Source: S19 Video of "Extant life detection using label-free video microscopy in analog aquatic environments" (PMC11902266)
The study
The authors use a field-portable digital holographic microscope (405 nm laser, at most 15 frames per second) to image water and ice samples from extreme sites on Earth, as stand-ins for other planetary bodies. They assess motion, shape and optical properties as possible signs of life.

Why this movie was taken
It is an in situ recording from Grotto Pool Spring (GPS1) at The Cedars, California, a hyperalkaline spring fed mostly by shallow ground water. The sample is natural and unlabelled: no stain or fluorescent marker, and no stimulus is mentioned. Grey levels come from computer reconstruction of holograms; whether this is one focal plane or a projection of several is not stated. Single panel. The number at top left runs from 0 to 100 and appears to be a frame count; the real frame interval is not given. A thin red circle is an added annotation, not explained in the caption. Scale bar 50 µm.

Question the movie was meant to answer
Does anything in the spring water move in a way distinguishable from passive motion (Brownian motion, fluid flow, sinking or floating), and if so, how?

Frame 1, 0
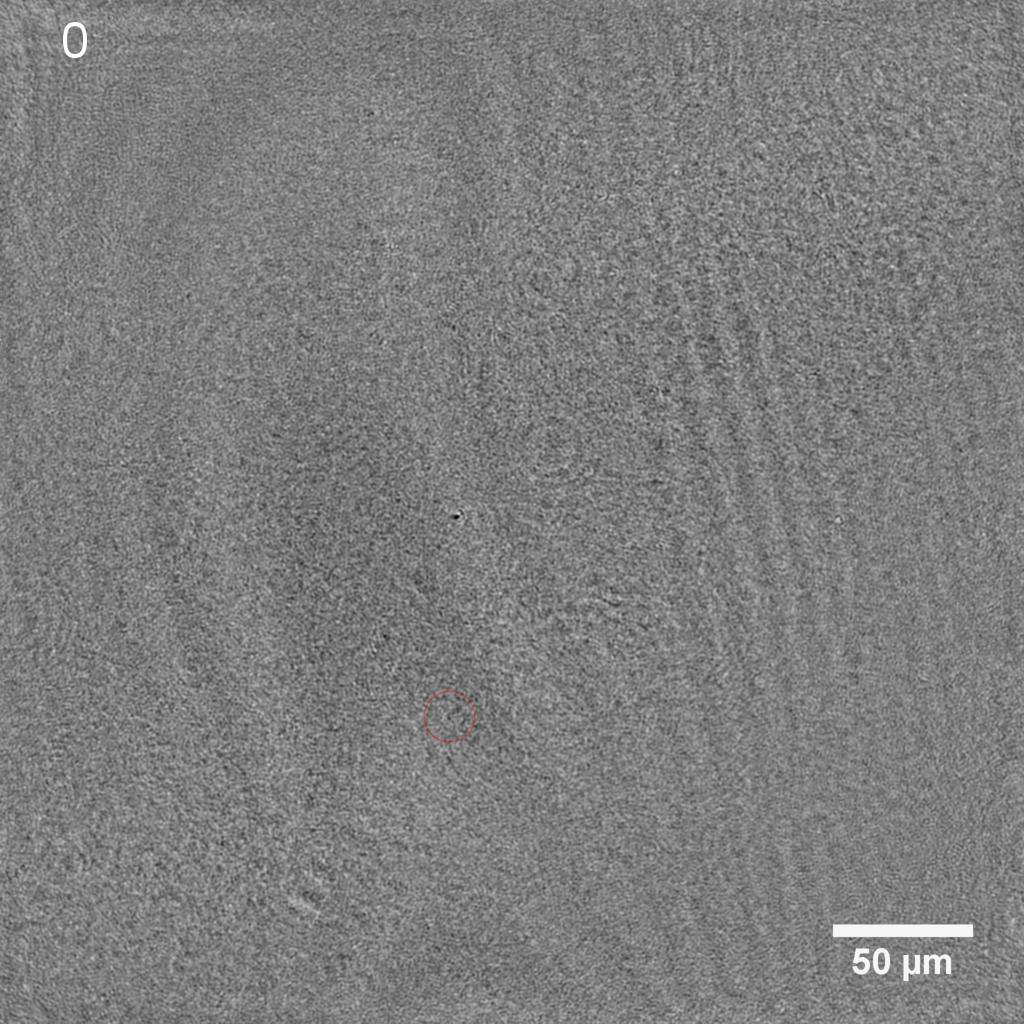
The system is the sparse microbial community of a spring fed by groundwater that has reacted with mantle rock. In other work, water from The Cedars is very alkaline (pH 11 to 12), rich in calcium and hydrogen, and poor in inorganic carbon and electron acceptors [PMC6305446]. Its springs hold only about 100 to 1,000 cells per mL [PMC10373932], so a microscope field may often contain no cell at all. Hydrogen-oxidizing *Serpentinimonas* isolated here are rods 1 to 3 µm long that swim with a single polar flagellum [PMC8513617]. Swimming is hard to power: with so few protons outside, a proton-driven flagellar motor has little inward gradient to use. Many alkaliphiles elsewhere use sodium [PMC3457975], but the ion used in this spring is unknown. Mineral grains, probably carbonate, may share the water and be as small as cells.

The recording tests whether any particle propels itself. A swimmer should hold a direction, turn or change speed independently of its neighbours, whereas drift carries nearby particles together and Brownian motion only jitters them.

At this moment the water looks nearly empty, fitting a low-biomass spring. One compact particle a few micrometres across stands out near the centre, probably because it refracts or absorbs light differently from water; it could be a cell or a grain. The circled spot, about 70 µm away, holds only faint texture, so any cell there is too weakly scattering or out of focus to recognize. One frame cannot show motility, so life is undecided.

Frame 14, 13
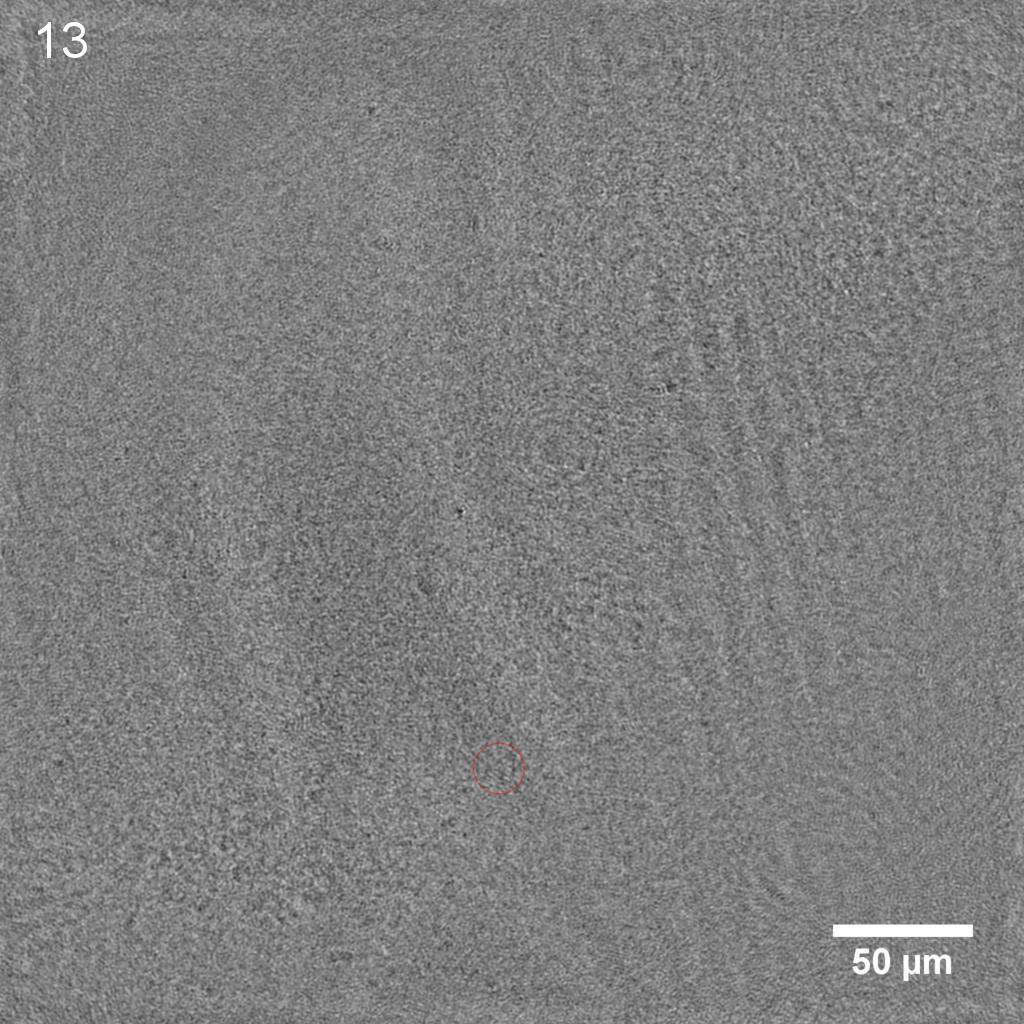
A probable swimmer is crossing the spring water as a faint dark spot only about 1 to 2 µm wide, the size of a small bacterium. It flickers in and out of the background, but comparing successive frames shows one spot moving inside the annotated circle. It covers about 26 µm over 13 counts, roughly 2 µm per count, and its diagonal path bends over the last few counts to nearly a right angle with the compact particle's own drift axis. The circle itself moves in straight, even legs between corners, so its regular pace is partly the annotator's; the spot follows the same route. If the count is in frames, the 15 frames per second limit caps the speed at about 30 µm/s, within the range of flagellated bacteria elsewhere. Such a cell would be spending an ion gradient on rotating its flagella.

The compact particle is the internal control. It shifts only about 2 to 3 µm, roughly at right angles to the swimmer's net path, and changes outline, probably by rotating or leaving focus. A current shared by both cannot explain the two paths, and Brownian motion at video rate should not carry a micrometre-sized body so far so steadily. Sinking, or different flow at another depth, remains possible, so self-propulsion is favoured but unproven.

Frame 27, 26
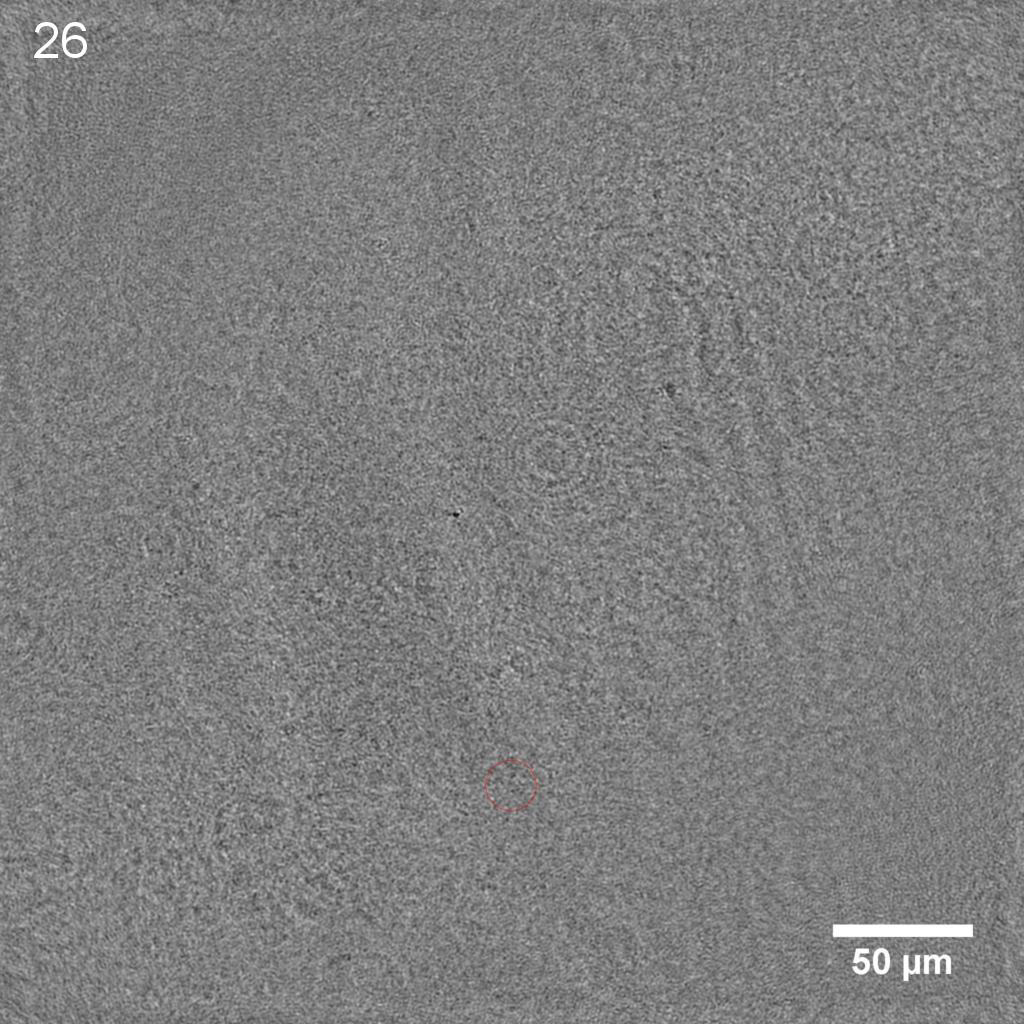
The probable swimmer brakes, all but stops and backs away, behaviour that sinking or a steady current would not readily produce. Its dark body can be followed through the event within the circle. It keeps about 2 µm per count until roughly count 16, then moves only about 3 µm in the next four counts, with its furthest point near count 18. From there it leaves on a heading about 150° from its approach, first at about 1.2 µm per count and then faster. Net displacement over the interval is only about 5 to 7 µm, against 26 µm before.

Slowing, a near-reversal and renewed acceleration are what bacteria with polar flagella elsewhere do when the motor switches rotation and the cell backs up [PMC4640873]. That is a guess here, since no flagella are resolved and a turn partly in depth would look similar in a flat view. The circle leaves the corner at an even, slow pace, but the body lies up to about 3 µm off it here, so the body is the better guide.

The compact particle shifts only about 2 µm and looks darker and more elongated, probably from rotation or focus, without sharing the turn. This strengthens self-propulsion, though a local eddy remains possible.

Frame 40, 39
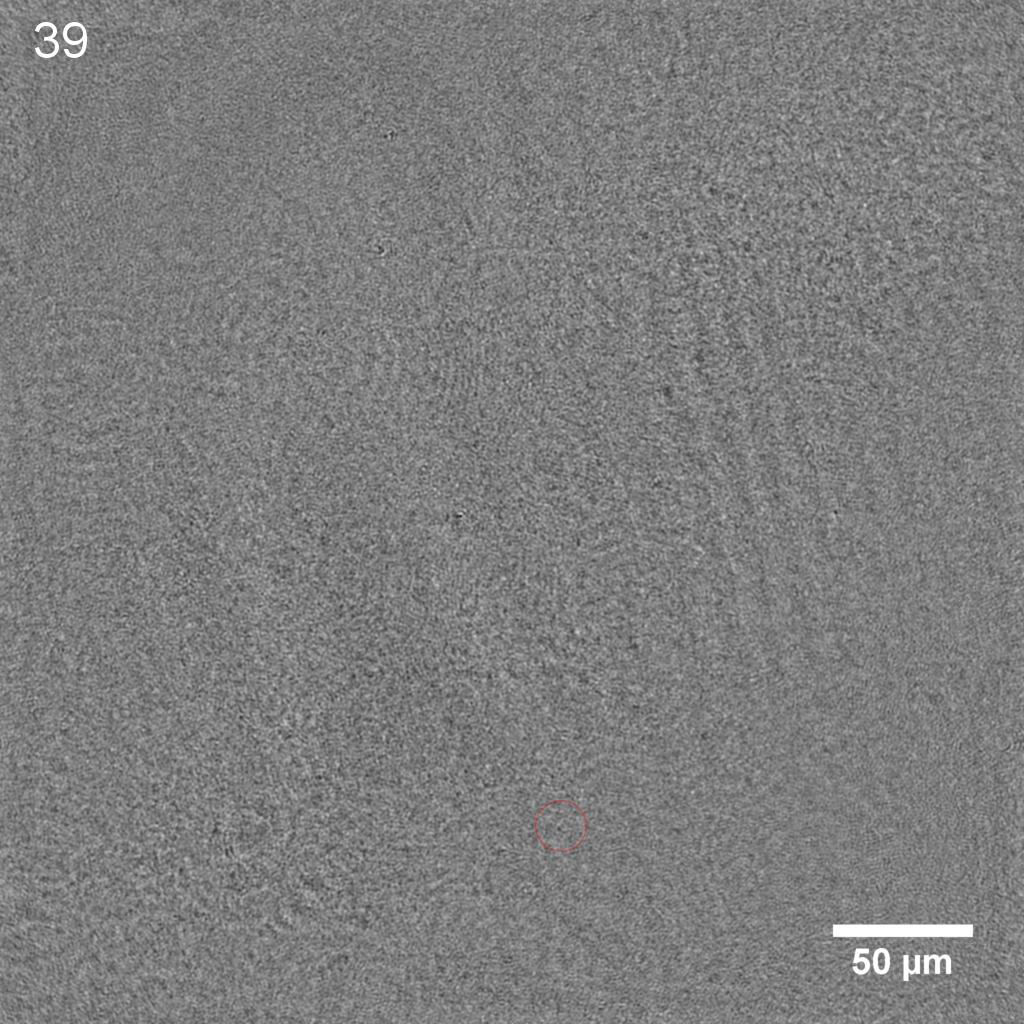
The probable swimmer has resumed running and recovers the pace it had before the stall. Its dark body is at its clearest in this interval, almost centred in the circle, and covers about 23 µm net at roughly 1.9 to 2.1 µm per count. It runs almost straight until about count 32, then bends by roughly 50° into a second straight stretch without measurably slowing. A run, a stall with a near-reversal, and a new run at the old speed fit a cell with a fairly constant propulsive force that it can redirect. Flagellar bundles or single polar flagella work this way elsewhere.

The bend differs from the earlier stall because speed is kept through it. It may be a brief change in motor rotation or rotational Brownian motion tilting the cell, and the unknown frame interval prevents choosing.

The compact particle moves only about 1 µm and loses contrast, probably through rotation or focus, so the spring water near it carries no matching current. Because a body, and not just the annotation, makes these runs, swimming is now the best reading, although a different flow at the swimmer's own depth has not been measured.

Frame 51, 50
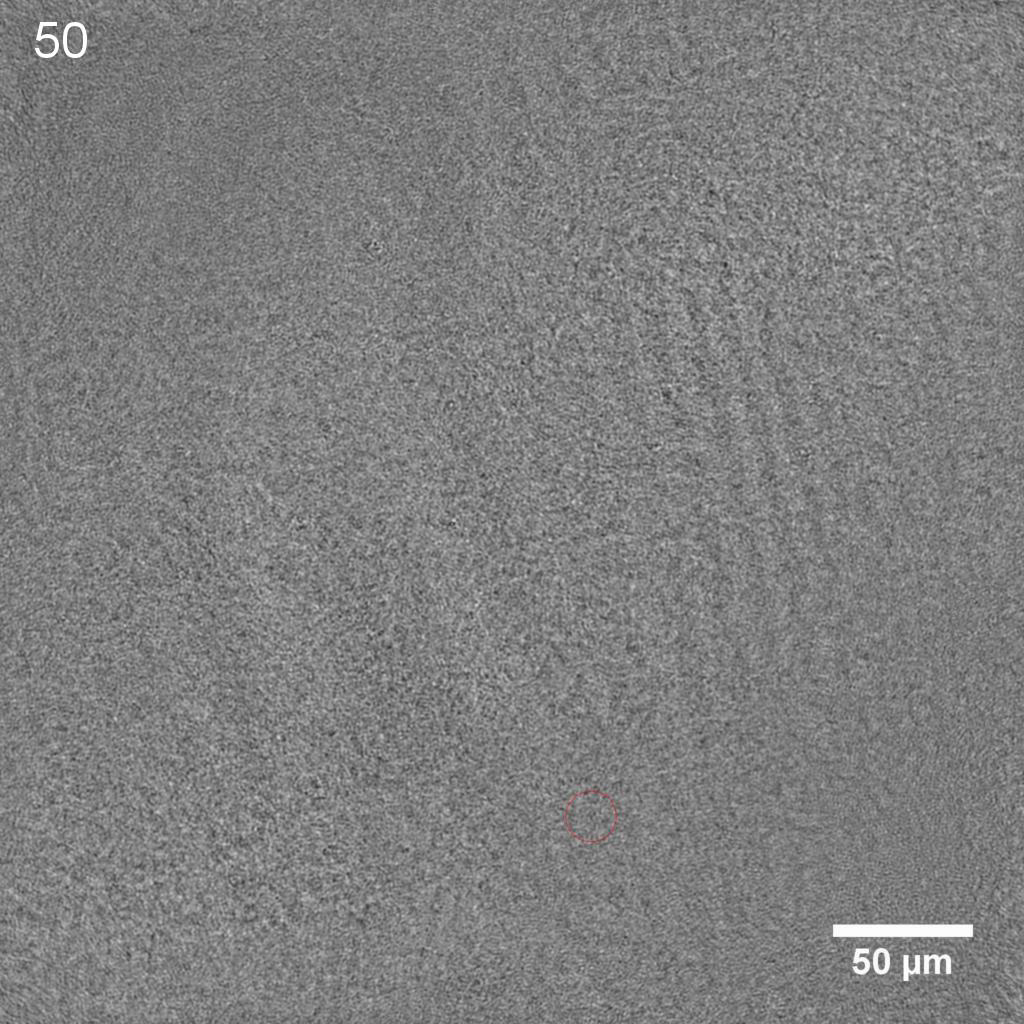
The probable swimmer slows and turns a second time, so the slowdown and new heading seen around counts 16 to 20 now looks like a repeated behaviour. Its dark body is still visible as it drops from about 2 to about 1 µm per count near counts 40 to 43 and starts to curve. After that it can no longer be told reliably from the background, although the grain of the image there would still reveal a body as dark as before. The cell has probably moved out of focus, which would mean swimming partly in depth.

The later path therefore rests on the circle. It moves at about 0.85 µm per count from about counts 41 to 47, then leaves at about 2.4 µm per count. Its heading swings by roughly 120° in all, always in the same sense, and its net gain is about 11 µm.

Repeated slowing and recovery is hard to get from sinking or steady flow. It suits a cell whose flagellar motors pause or switch, letting the body reorient before thrust resumes, as in bacteria elsewhere. That remains a guess.

The compact particle shifts about 3 µm and a second particle farther along only about 1 µm, neither sharing the turn. A local eddy, or tracking error once the body is lost, is not excluded.

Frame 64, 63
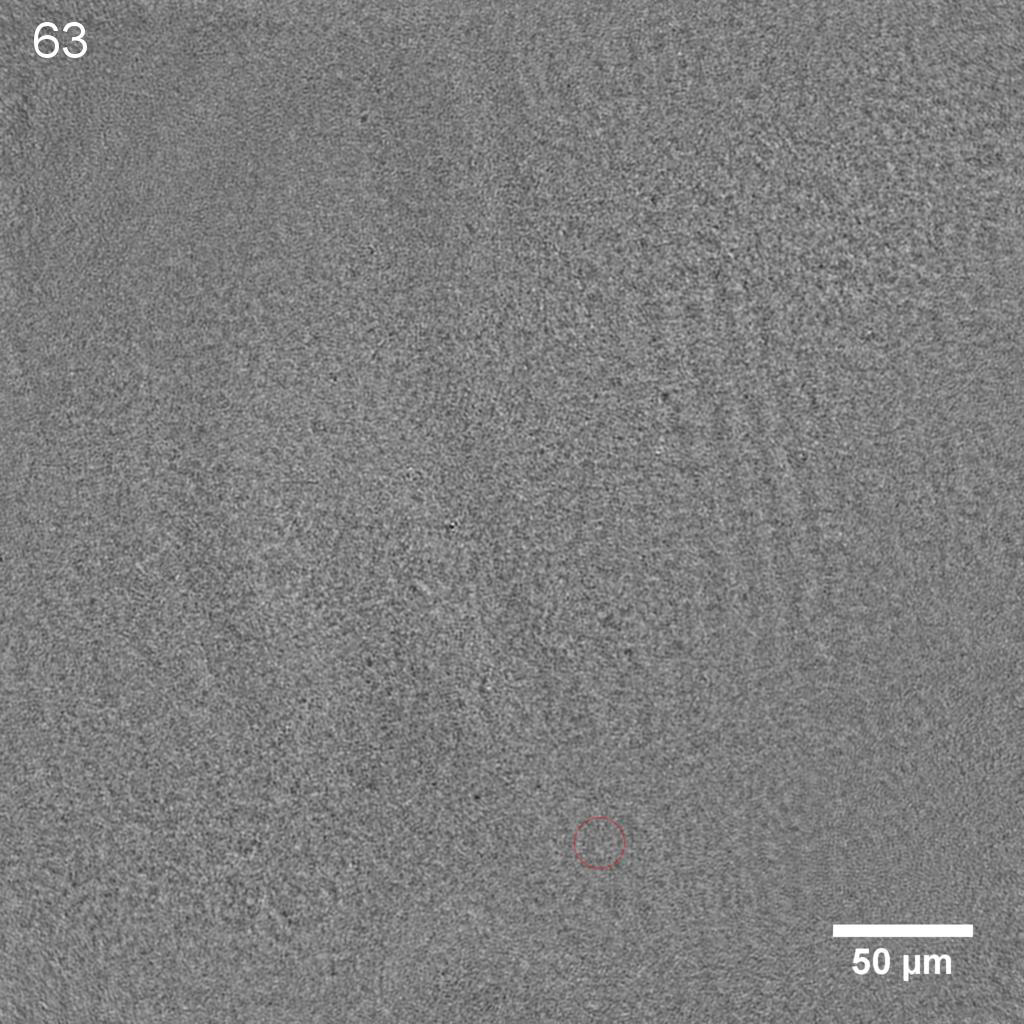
The probable swimmer is marked as changing course sharply twice, and the second time it reverses almost directly back along its path. Right at count 50 the circle turns by about 135°. It then runs straight for about 15 µm until count 59, at roughly 1.7 µm per count, turns back there, and retraces some 5 µm at about 1.3 µm per count. The net advance is only about 10 µm.

Steady sinking or drift cannot reverse like this. Bacteria with a single polar flagellum elsewhere swim forward or backward according to the motor's rotation [PMC4640873], so a run-and-reverse swimmer is a reasonable guess. A turn through depth could look the same in a flat view, and the unresolved body axis cannot decide between them.

The evidence is weaker than for the earlier turns. A faint dark spot may accompany the circle from about count 51 to 59, but it barely exceeds chance, and none is detectable after the reversal. The circle also moves in straight legs between marked points, so the sharp corners and even speeds need not be the cell's own.

The compact particle shifts only about 1 µm while its contrast flickers, so neither vibration nor a shared current explains the reversal, but tracking error remains possible.

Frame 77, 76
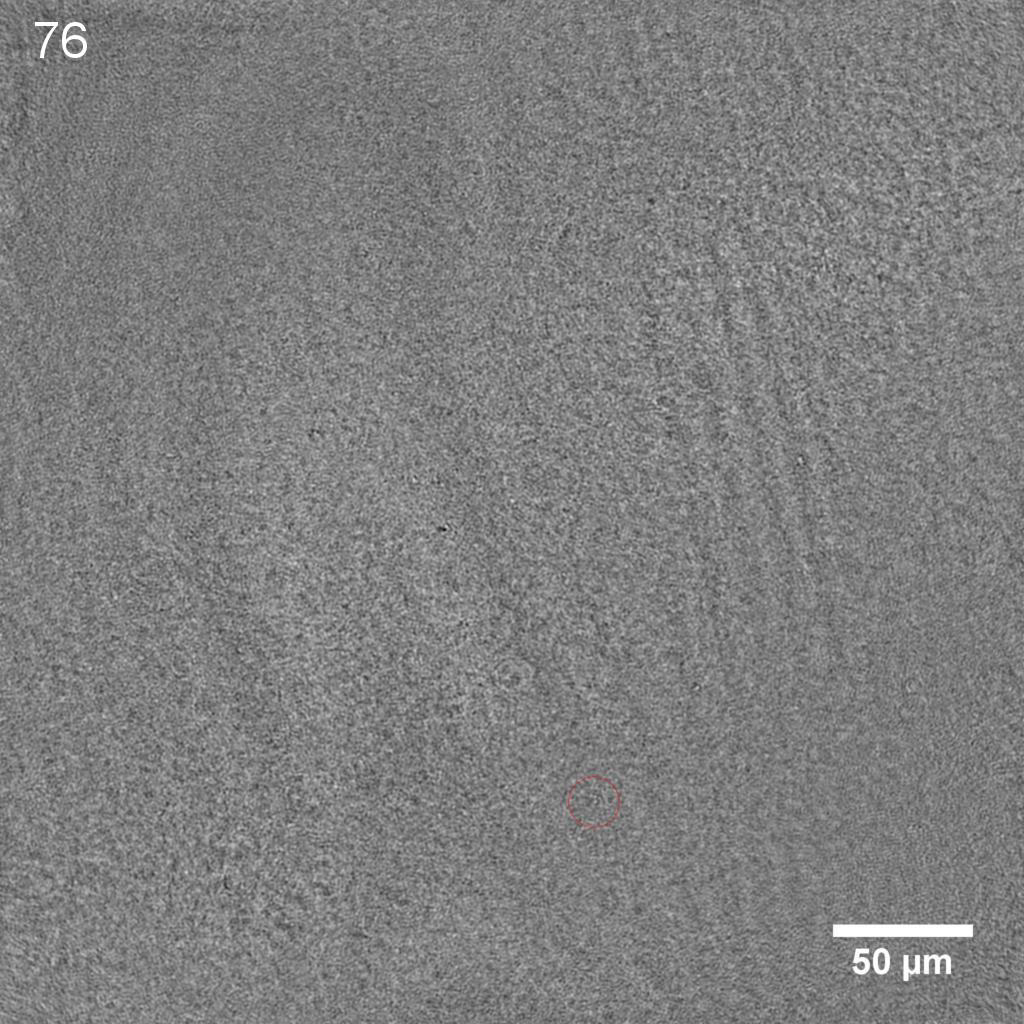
The probable swimmer is marked as carrying on along the reversed course, so the turnaround near count 59 began a sustained run and not a brief wobble. The circle advances about 15 µm in a straight line at about 1.25 µm per count until count 75, slower than the outbound 1.7 and the early runs near 2, then turns off by more than 90° in the last count. Measured from the reversal, the return leg is about 20 µm, longer than the 15 µm outbound leg.

Brownian motion should not sustain that; a cell backing up under reversed flagellar rotation, or swimming forward after a sharp turn, would. The lower speed may mean weaker thrust in reverse, or motion partly in depth, and only the average over the leg is meaningful because the circle is drawn with even steps.

No body can be distinguished inside the circle, although one as dark as in the early runs would still be detectable. The cell has probably left focus, or the circle is no longer on it. Small bright specks at count 76 are no stronger than chance texture.

The compact particle drifts by about 3 µm, roughly at right angles to the track, so a weak current may be present but cannot account for this run.

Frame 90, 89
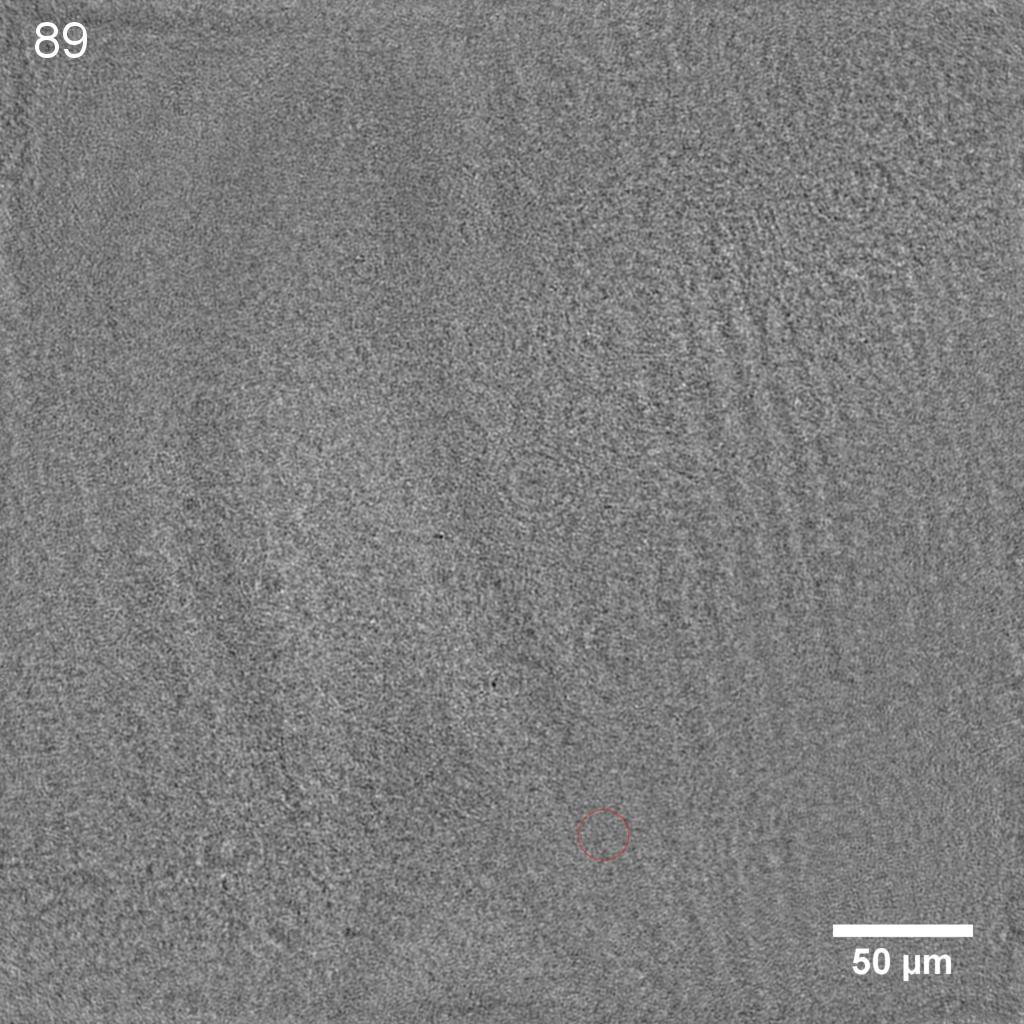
The probable swimmer is marked as turning through a tight, open loop while still moving, unlike its earlier stalls and the reversal near count 59. The circle swings its heading in one rotational sense by roughly 200° or more, in a few straight legs joined by corners. It covers about 30 µm of path but gains only about 12 µm net. The pace averages about 2.3 µm per count, at least that of the early runs, so if the circle is on the cell, thrust stayed on while the cell was steered.

Bacteria elsewhere circle in a constant sense near a surface, because drag on the counter-rotating body and flagella bends the path. A flat view of a helical path would look similar, and nothing here shows whether a wall is close. A small eddy could also trace a loop, but would not readily explain the earlier straight runs and reversal.

The cell's body remains undetectable inside the circle, where one as dark as in the early runs would show. The loop therefore rests on the annotation alone, and swimming out of focus is the most likely reason. The compact particle continues its slow drift, by about 3 µm.

